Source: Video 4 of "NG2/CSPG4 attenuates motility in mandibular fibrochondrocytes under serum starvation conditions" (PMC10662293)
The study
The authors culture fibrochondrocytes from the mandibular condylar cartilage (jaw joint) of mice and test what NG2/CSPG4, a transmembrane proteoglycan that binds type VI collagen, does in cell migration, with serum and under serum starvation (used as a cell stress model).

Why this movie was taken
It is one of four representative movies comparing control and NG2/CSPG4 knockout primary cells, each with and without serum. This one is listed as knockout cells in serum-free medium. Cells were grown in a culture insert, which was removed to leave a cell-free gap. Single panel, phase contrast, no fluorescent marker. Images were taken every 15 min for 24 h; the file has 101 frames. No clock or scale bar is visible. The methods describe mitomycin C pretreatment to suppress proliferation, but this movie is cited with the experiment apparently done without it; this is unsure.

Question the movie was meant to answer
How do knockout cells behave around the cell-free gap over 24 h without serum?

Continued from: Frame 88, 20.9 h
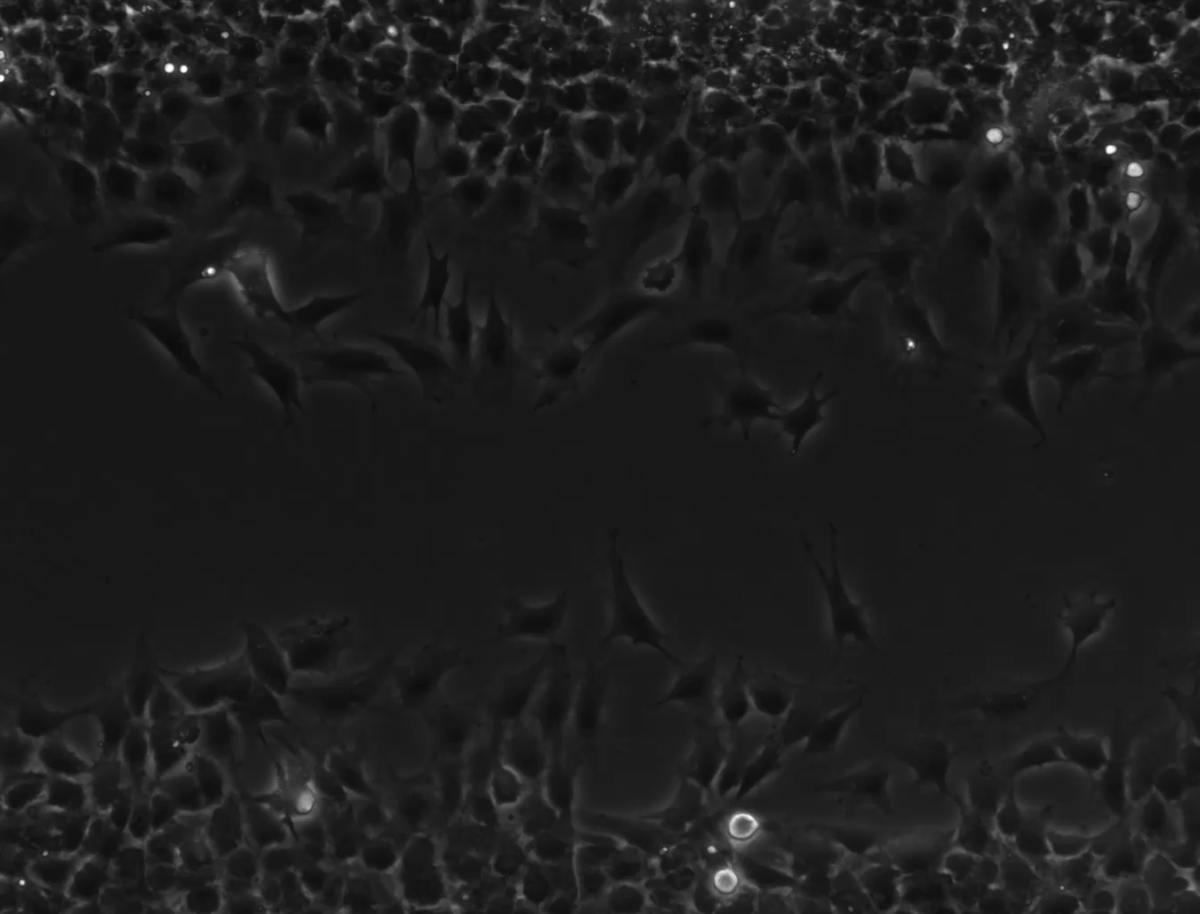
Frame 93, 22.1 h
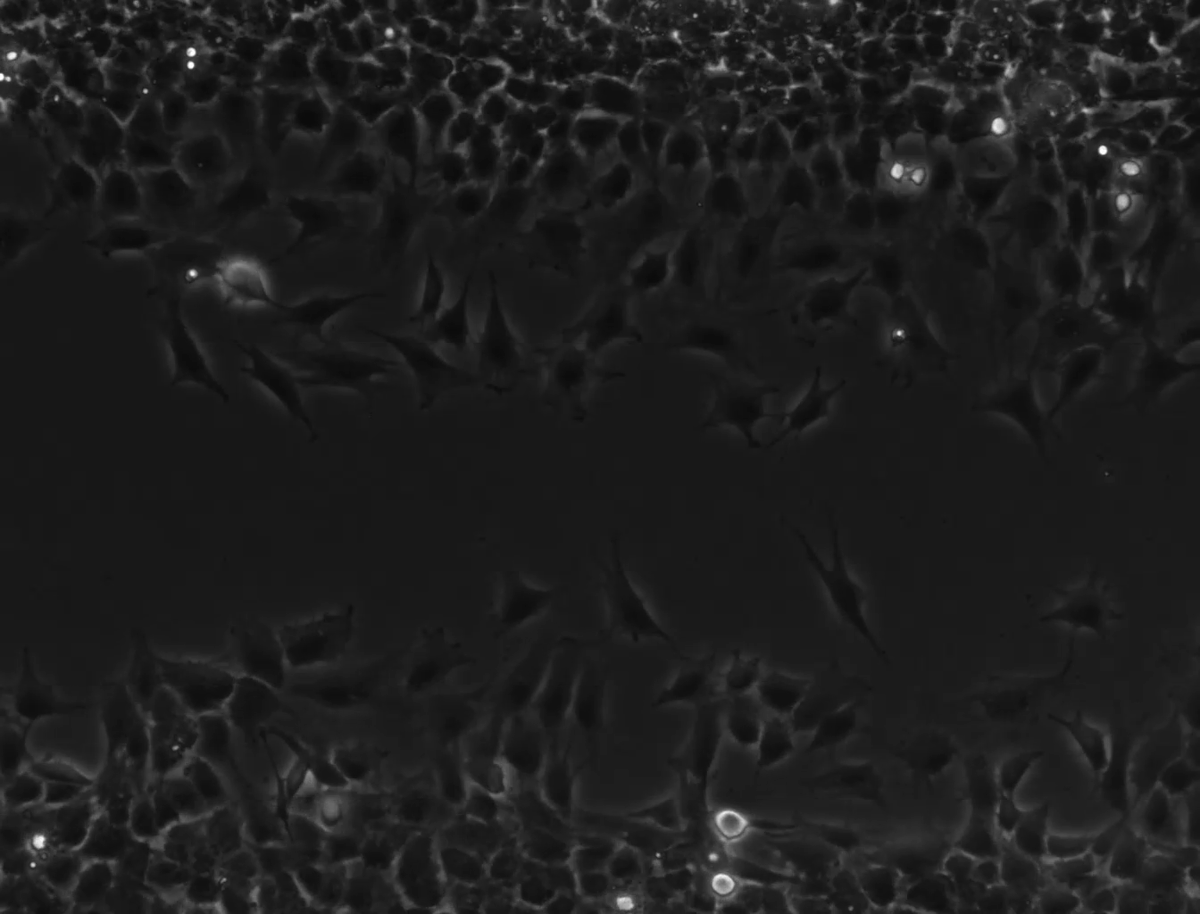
The serum-starved knockout cells are letting go of their rears and of each other, but release does not reliably become travel. The lower edge cell with the ruffled fan loses its tail by about 21.1 h, yet instead of surging forward it becomes star-shaped with short spikes all round, so it has probably lost its front. The forked-tip leader does move its body a little forward and trails a thin tail, while the triangular cell narrows without advancing its tip.

Behind them, cells arching over one lower-sheet opening part by 22.1 h, consistent with contacts failing under tension. Farther along, an edge cell pulls away from its followers and points into the gap.

Division persists even this late: an upper-sheet cell rounds by 21.8 h and is paired at 22.1 h. The ringed upper-margin cell re-spreads without a visible pair. The folded cell abruptly loses refractility by 21.6 h, through spreading or membrane failure, and two more lower-sheet cells turn refractile, fate unknown.

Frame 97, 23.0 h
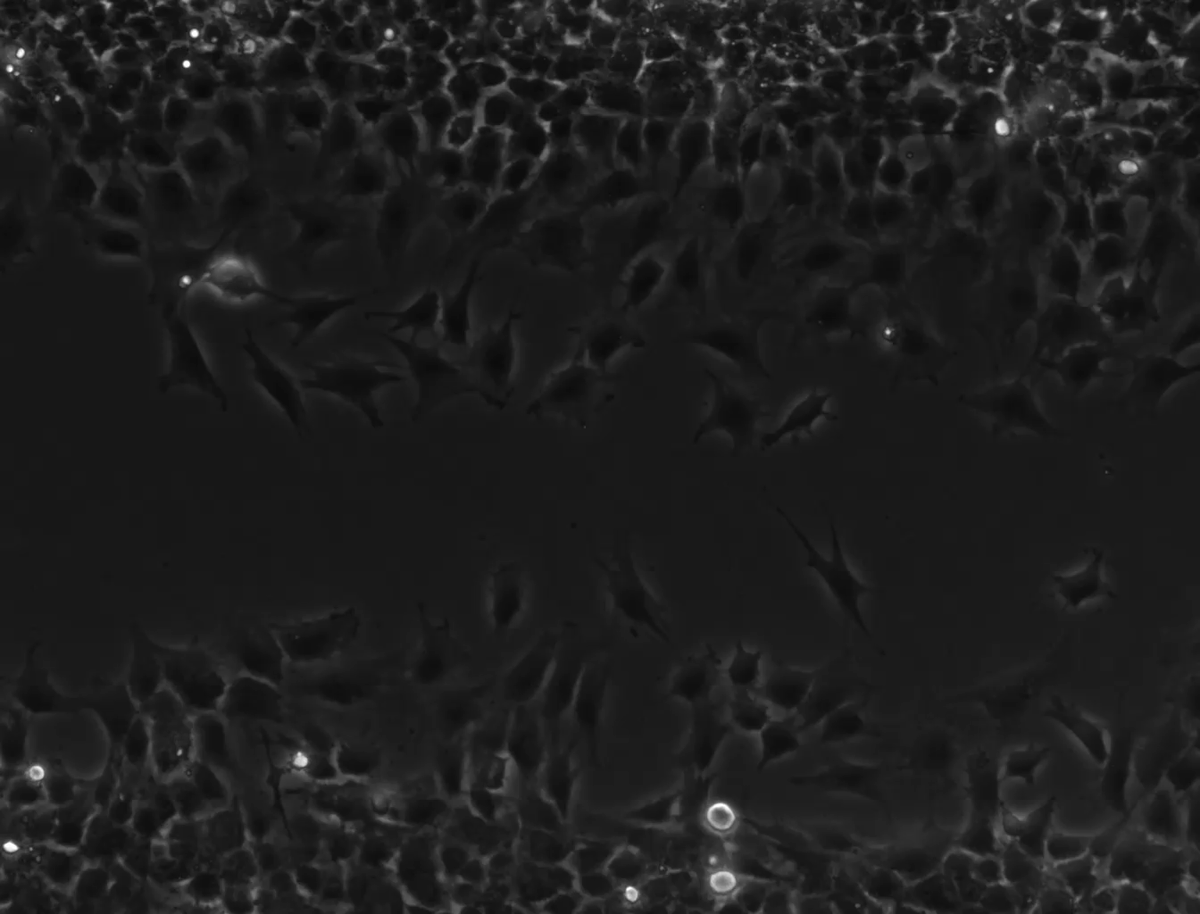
The serum-starved knockout cells are still cycling between retraction and re-spreading, with little net closure of the gap. At the lower front, the star-shaped cell draws in its spikes, keeps a few thicker processes and moves about half a body length forward, so losing its front was not permanent. The forked-tip leader lengthens one prong, but its body barely follows. Its triangular neighbour blunts its forward tip, while another leader pulls in its side arms by 22.6 h. At the upper front, the spiky star cell becomes elongated obliquely and the foremost pair keep reshaping near each other.

The upper-sheet pair seen at 22.1 h is two flat daughters by 22.3 h, confirming division. In the lower sheet, a stretched cell beside an opening gathers into a refractile ball at 22.6–22.8 h, probably by recoil under tension. Another refractile body appears at a second opening's rim by 22.8 h; recoil, mitosis, death or drift could explain it. One long-refractile upper-sheet body fades by 22.8 h, through membrane failure or spreading.

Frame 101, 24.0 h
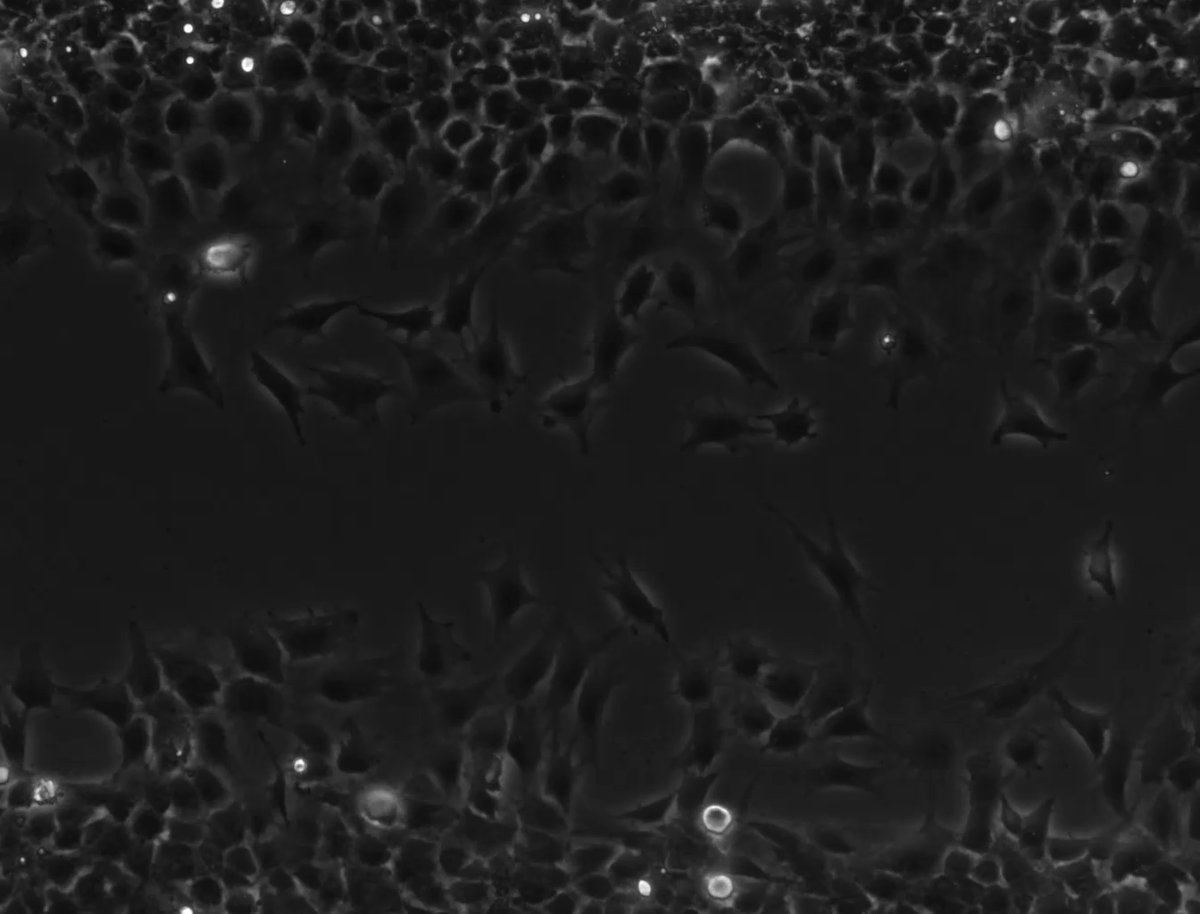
The serum-starved knockout cells end the 24 h still motile but without closing the gap, as shape cycling continues to outpace travel. At the lower front, the star-shaped cell rounds partly by 23.3 h, then re-forms as a narrow spindle pointing into the gap, slightly farther forward. A neighbouring leader sprouts side processes, and the forked-tip leader hardly moves. At the upper front, one of the foremost pair compacts into a spiky body and touches its partner by 23.8 h, while another edge cell gathers behind a broad front.

The sheets are also loosening internally. In the upper sheet a small oval opening, still narrow at 23.5 h, jumps to a large smooth circle by 23.8 h as the cell along one side pulls back into a compact lobe. Such a sudden recoil fits a contact or adhesion giving way under tension. A lower opening enlarges too. A refractile body at its rim turns lumpy, favouring apoptosis, and a hazy, swollen body nearby could be a dying cell. An upper-margin cell rounds from 23.3 h with no clear split.

This movie alone cannot separate the effects of starvation and NG2 loss.

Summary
Condylar fibrochondrocytes narrow a gap by protruding, gripping the substrate and releasing their rears, while division supplies extra cells. Both margins stayed nearly straight for about half an hour. By 3 h edge cells had loosened, and by 6 h the first upper leaders were crawling out. The lower front also crept forward from the first hours, but more slowly, and sent out clear leaders only from about 9 h. Divisions began by 1.7–2.6 h, were frequent to about 13 h, often at or near the front, and continued sparsely to 22 h. Daughters usually flattened within about half an hour, and some joined the front. From about 12 h leaders separated into spindle and star shapes, and many cycled between retracting and re-spreading. Openings grew behind them, probably as contacts failed under tension, while some cells blebbed or lost refractility, probably dying.

Leaders gained little in any one hour, but small steps added up. The fronts took up about 2–3% of the starting gap per hour for most of the movie and slowed after about 22 h. The clear gap fell to about 40% of its starting width, with the upper front supplying about three fifths of this. It stayed open.

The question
Cells listed as NG2/CSPG4 knockout invade the gap without serum, as a loosening front with scattered leaders, and do not close it in 24 h. The companion movies give a first comparison, one field each. With serum, knockout and control cells both close nearly all of the gap and narrow it at similar rates for the first 11 h, so serum is the larger influence on closure. Without serum, the control gap still measures about two thirds of its starting width at 24 h, against about 40% here, and more of the control leaders lie detached and alone. In these two fields, then, starved knockout cells filled more of the gap than starved controls, and as a more continuous front. One movie per condition cannot establish an effect of NG2 loss: density, division and field choice could produce it. Division at the front (6.2–6.7, 8.6, 10.3–10.8 h) also means that the narrowing is not migration alone. Replicates, cell tracking and verified mitomycin C treatment are needed.

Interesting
First, cells keep dividing without serum, even at 22 h. Pairs also appear in the starved control by 2.4 h, so division does not require NG2 loss. Early divisions may be cells committed before serum was withdrawn, since cells past the restriction point can finish the cycle without mitogen (PMC5983510); the late ones are harder to explain that way and may reflect self-made signals. I am confident of the division, not its cause. EdU pulses, and tracking with and without mitomycin C, would separate its share of gap filling.

Second, smooth openings form inside both sheets (19.9, 24.0 h), and one widens abruptly at 23.8 h as a neighbouring cell recoils. Contractile cells may be tearing weak contacts, although cell death could contribute; I am moderately sure of tension. Rounded openings also form between cells at the starved control margin. Membrane and cadherin labels, traction microscopy and myosin inhibition would test it.

Third, leaders lose and rebuild their fronts; the foremost upper cell is still spiky at 19.9 and 24.0 h. Starved control leaders do the same, turning star-shaped, rounding and re-spreading, so the cycling itself cannot be put down to NG2 loss; starvation or sparse matrix could cause it. NG2 could still tune its rate: in mouse fibroblasts, excess surface NG2 makes migration more directional, and silencing NG2 returns it to normal (PMC4600748). Persistence measurements in both genotypes, Rac/Rho sensors, NG2 re-expression and type VI collagen coating would test it.

